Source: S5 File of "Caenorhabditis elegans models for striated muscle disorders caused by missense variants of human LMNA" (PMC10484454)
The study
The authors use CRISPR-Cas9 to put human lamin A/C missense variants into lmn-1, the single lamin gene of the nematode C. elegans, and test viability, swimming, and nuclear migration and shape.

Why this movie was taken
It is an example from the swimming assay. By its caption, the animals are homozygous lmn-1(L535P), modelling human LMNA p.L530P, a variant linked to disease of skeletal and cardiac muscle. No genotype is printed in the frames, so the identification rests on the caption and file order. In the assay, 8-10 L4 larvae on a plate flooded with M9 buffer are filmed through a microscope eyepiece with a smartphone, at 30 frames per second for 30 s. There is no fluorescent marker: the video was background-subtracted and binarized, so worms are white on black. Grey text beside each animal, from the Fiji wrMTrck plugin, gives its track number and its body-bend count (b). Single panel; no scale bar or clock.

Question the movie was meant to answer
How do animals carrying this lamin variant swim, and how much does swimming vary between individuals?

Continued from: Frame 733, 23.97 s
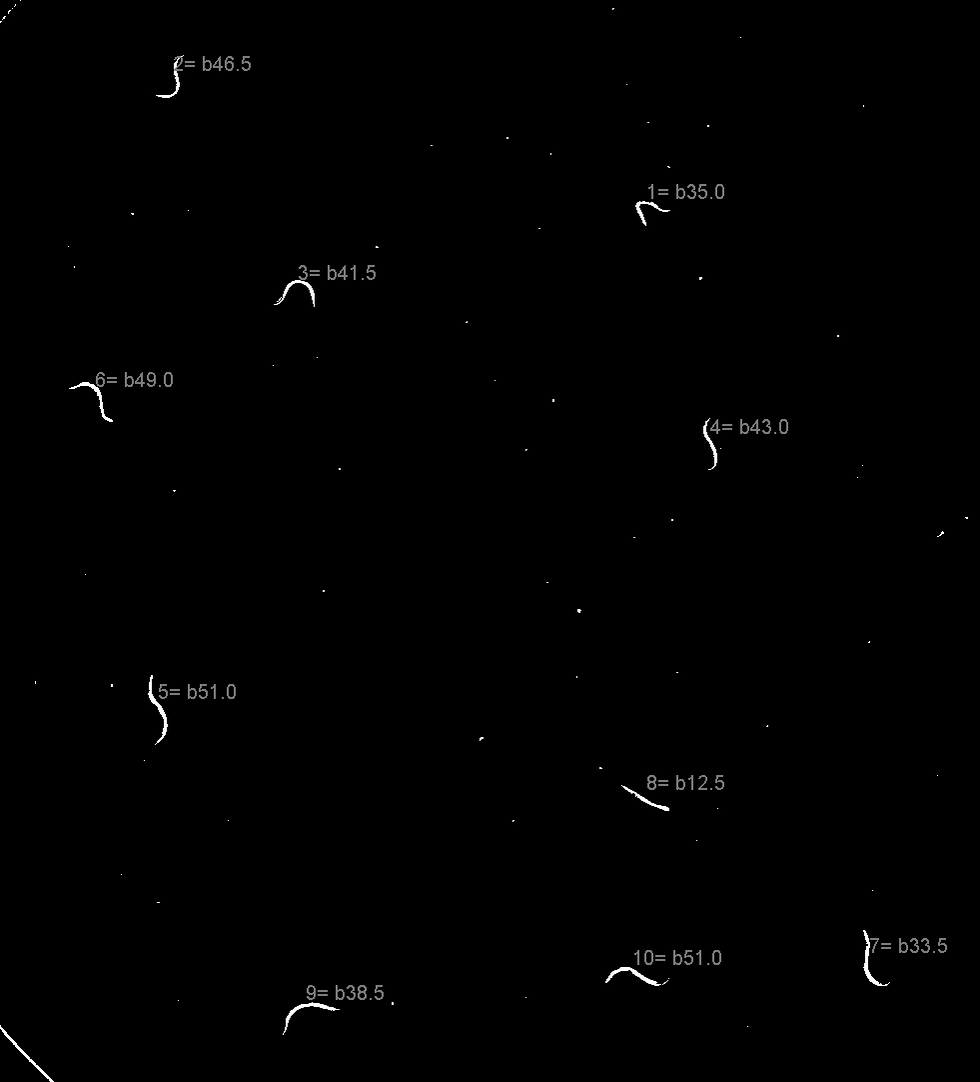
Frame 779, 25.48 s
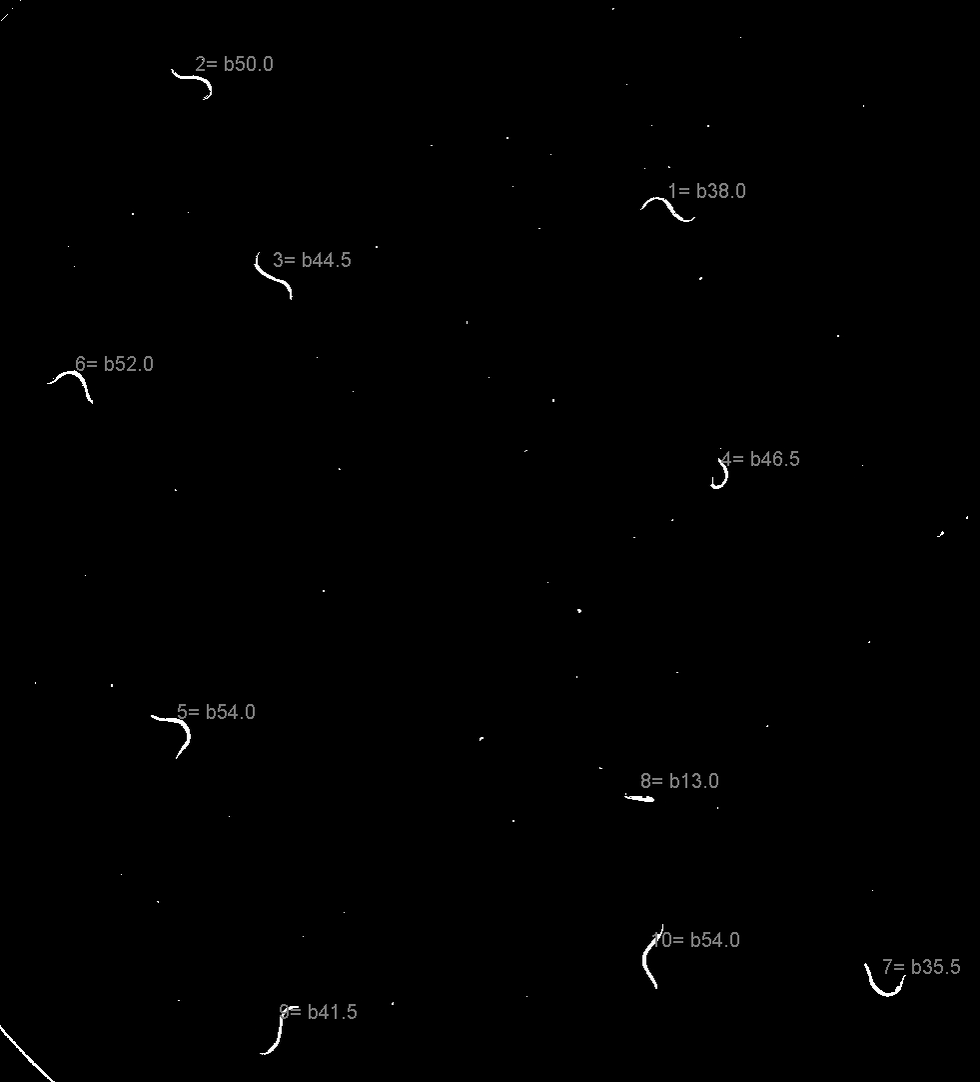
Worm 1's motor circuit is back at full tempo: it lengthens to an open body and reverses its bend with each added 0.5 count, at 2.0 cycles per second. Its low rate while foreshortened was therefore reversible, and probably partly hidden bending.

Worm 8 again breaks out of shallow waves into tight flexion. One end folds by 24.24 s, the body is a compact knot at 24.47 s and a kinked loop at 24.73 s, then a short, thickened line, with only 0.5 count added. Its muscle still shortens strongly, but from 24.99 s it probably lies folded or edge-on, so absent counts cannot be read as absent alternation.

Worm 7 averages 1.3, losing time in a held curl and again at 24.73-24.99 s, as in earlier turns. Worm 10 swings its body axis yet keeps 2.0, and worm 3 rings without losing a count, so turning or deep bending need not interrupt rhythm. The others hold 2.0-2.3, still without fatigue.

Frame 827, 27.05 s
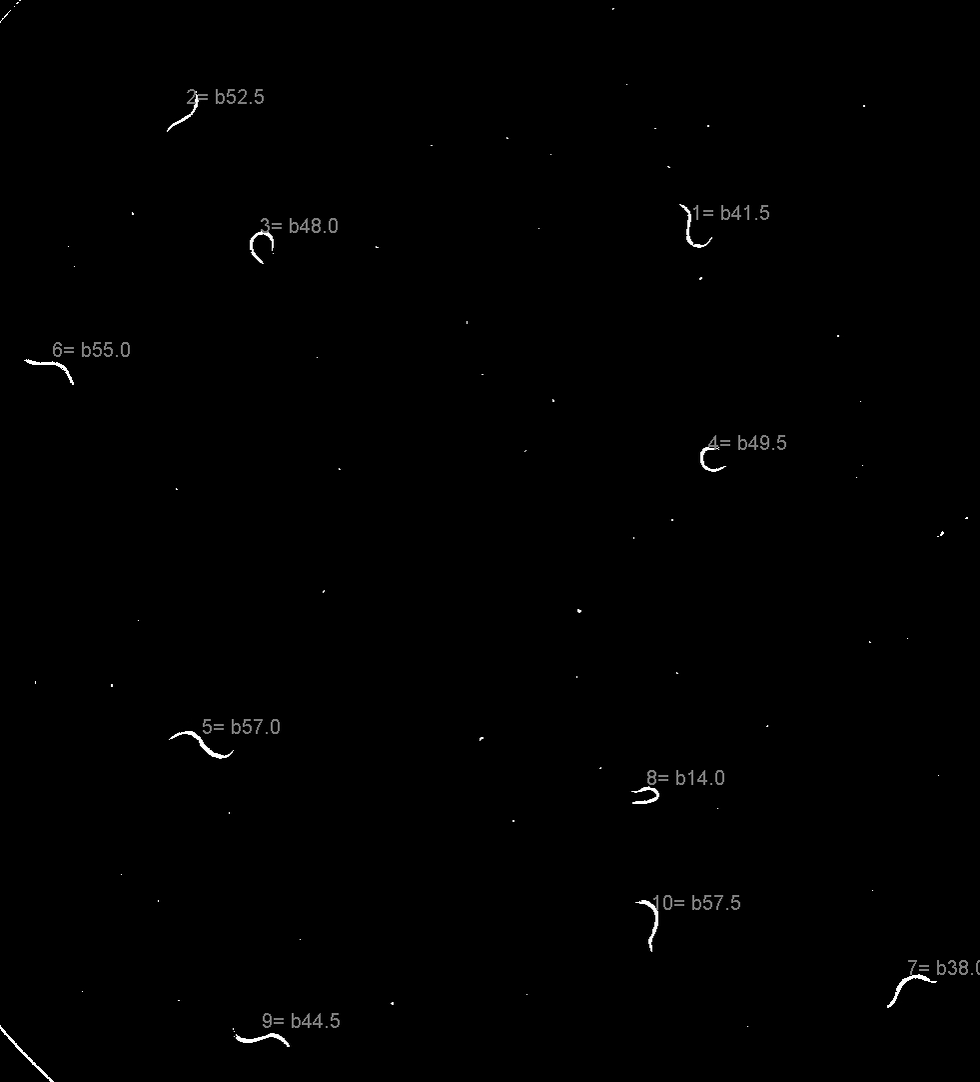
Worm 8's motor circuit again reaches the opposing side but cannot match the first. The larva opens partly by 25.74 s, hooks one end, and passes through a hairpin by 26.27 s as the bend moves from the hooked end along the body over about 0.5 s. It arches the opposite way at 26.53 s, then re-hooks and closes to a hairpin on the first side by 27.05 s. The opposing bend reaches less than half the mid-body depth of the first. Unless it rolled, this asymmetry supports weak opposing drive, while the bend itself does travel. Its muscle both shortens and releases within about 0.3 s, so rigid shortening is unlikely. It gains only 1.0 count in 1.57 s, although its silhouette remains short at times and may hide bends.

Worm 4 coils at 25.74 s without a count, then averages 2.3 cycles per second, so its rhythm restarts at full tempo. Worm 3 makes deep alternating bends at 2.2 and advances about half a body length. Worms 2 and 7 average 1.6; worms 1, 5, 6, 9 and 10 hold 1.9-2.2. Near the end of the swim there is still no general fatigue, so worm 8's deficit looks like an individual difference rather than a shared decline.

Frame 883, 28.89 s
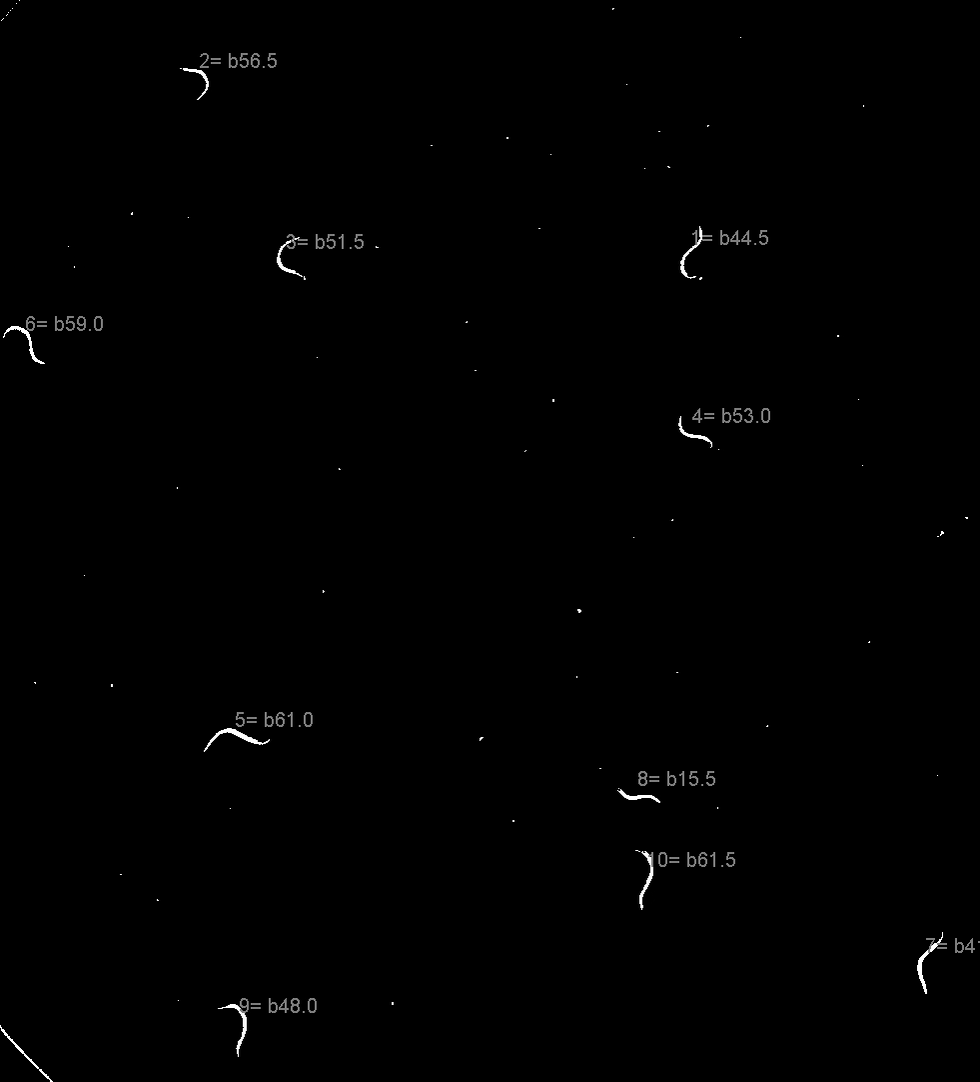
Worm 8's motor circuit flexes and releases repeatedly but seldom carries through to a strong opposite bend. The larva opens from its hairpin to nearly straight with a small hook by 27.67 s, rings at 27.97 s, relaxes to a shallow S at 28.26 s with its body axis swung by about 65 degrees, hooks tightly at 28.59 s and flattens again by 28.89 s. Its deep bends all fall on the same side of the hooked end, and the opposing bend at mid-body is only about a third as deep. It adds only 1.5 counts in 1.84 s (0.8 per second) and hardly travels. Flexion and release within about 0.3 s show that its muscle is fast enough, so a weak opposing phase remains the best guess, though repeated turning or rolling could contribute.

Worm 1 pauses its count briefly near 28 s and averages 1.6. Worms 2, 5, 6 and 10 sustain about 2.2 and advance about half a body length, without fatigue at 29 s.

Over the whole swim, nine larvae average about 1.4-2.1 cycles per second and worm 8 about 0.5. If all share the variant, it permits near wild-type rhythm; without a control here, worm 8's deficit cannot be assigned to lamin.

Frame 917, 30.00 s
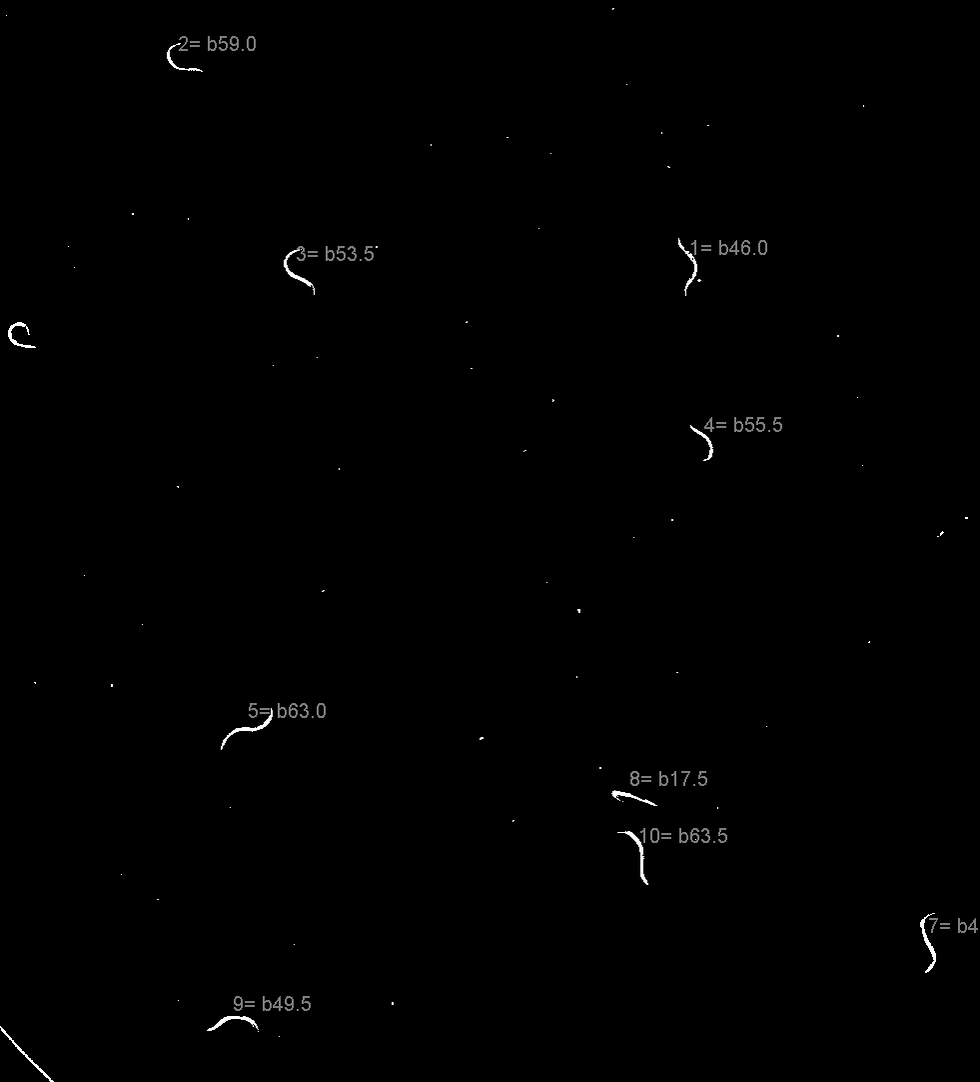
Worm 8's motor circuit ends the swim in one of its better bouts of alternation. One end hooks by 29.08 s and arches deeply by 29.25 s, the body bends into an opposite C by 29.64 s, and the end hooks back by 29.80 s. That is a visible cycle in about 0.7 s, although its 2.0 counts in 1.11 s may include small flickers. The opposing phase does engage, but reaches only about a third of the depth of the first bend at mid-body, so weak opposing drive still fits. Each deep bend travels away from the hooked end but fades along the body, whereas worm 5's bends stay nearly even from end to end; this lopsided, fading wave probably explains why worm 8 barely travels.

Worm 9 coils around 29.25-29.44 s, straightens and arches along a new body axis, as in earlier turns. Worms 2, 3, 4, 5 and 10 hold 1.8-2.3, without fatigue at 30 s. Worm 6 loses its track label but keeps bending, so its missing count is not a stop.

Final totals give worm 8 about 0.6 cycles per second against 1.4-2.1 for the others, so the group differs mainly in how continuously rhythm is sustained.

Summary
These L4 larvae swim when cholinergic motor neurons contract body-wall muscle on one side while GABAergic neurons relax the other; the alternating bend works against the elastic, pressurised cuticle. LMN-1 lines nuclei in muscle, neurons and epidermis alike, so swimming tests the whole motor system.

Nine of ten larvae start rhythmic bending at once, reaching 3.0-5.5 counts by 2.29 s; by 10.22 s, postures show that one count is about one full cycle. Larvae 5 and 10 run at about 2.1-2.2 cycles per second over the first 10.22 s and at 2.0-2.1 over the last 6 s, so they show no clear fatigue. Others pause in tight coils and restart, such as larva 1 near 4 s and larva 9 near 9.4-10.2 s. Larvae 7 (near 8.1 s), 4 and 1 (much of 17-21.5 s) at times shrink to short bars, probably because they roll and bend toward the viewer.

Larva 8 cycles intermittently throughout. It sticks in hooks or spirals (11.86, 17.33, 19.39 s), makes shallow, partly foreshortened waves (22.14 s) and alternates better only in short bouts, including the last second. Its rapid uncoiling argues against contracture. From about 26 s its deep bends travel from the hooked end but fade, and the opposing bend is only about a third as deep.

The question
The movie answers this partly. It shows the range within this plate clearly: by 30.00 s most larvae have averaged about 1.4-2.1 cycles per second (larvae 5 and 10 reach 63.0 and 63.5), while larva 8 has 17.5, or 0.6. Larva 6 has lost its label by then but had 59.0 at 28.89 s, about 2.0 per second. Larva 8 already lags at 10.22 s (5.5 against 13.0-22.5). Individuals also vary over time as they coil and recover.

Most animals are near the wild-type tempo reported elsewhere. The companion movies do not supply a clean control: in the file captioned wild type, one larva ends at 0.0 counts, another at 4.0, and the highest legible final count is 37.5. Each of the four companion plates holds at least one nearly motionless larva; this is the only one in which all swim. Files and captions may therefore be mismatched, and this plate could even be the wild type; that is a guess. Until that is settled, neither near-normal rhythm nor larva 8's deficit can be assigned to the L535P variant.

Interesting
1. Larva 8 coils strongly yet alternates poorly, and from about 16.4 s nearly all its deep bends fall on the same side of the hooked end. This could mean weak or unreliable drive to the opposing side, perhaps from variable expressivity of the variant if present, or chance injury or a turning state. A roll could explain why its first hooks, before about 7 s, went the other way. I am confident of the behaviour, not the cause. Re-film such animals repeatedly beside verified wild type, image calcium in both muscle sides, and restore LMN-1 in neurons or muscle separately.

2. Bend rate and net travel separate, mostly through turning. Larva 3 (53.5 counts) and larva 4 (55.5) end within about one body length of their starts, while larva 5 (63.0) ends about four away. Yet larva 3's smoothed path is about 4-5.6 body lengths against about 7 for larva 5, and larva 10 covers about 8 but ends under two lengths from its start. Most larvae therefore make thrust but spend it on loops; larva 8 covers only 1-1.5. I am fairly sure of this. Curvature tracking with resolved coils would show whether deep bends also cost thrust.

3. Coiling often interrupts rhythm, which then restarts near full tempo, often along a new axis; even larva 8's coil at 17.3 s swings its axis by about 70 degrees. Turning seems likelier than fatigue; I am moderately sure. Rolls also occur in about a third of wild-type adult swimmers (PMC12593005), so they need not be a defect. Compare coil and roll frequency with verified wild type, and silence turning-associated neurons such as RIV, SAA and SMB (PMC10617738).

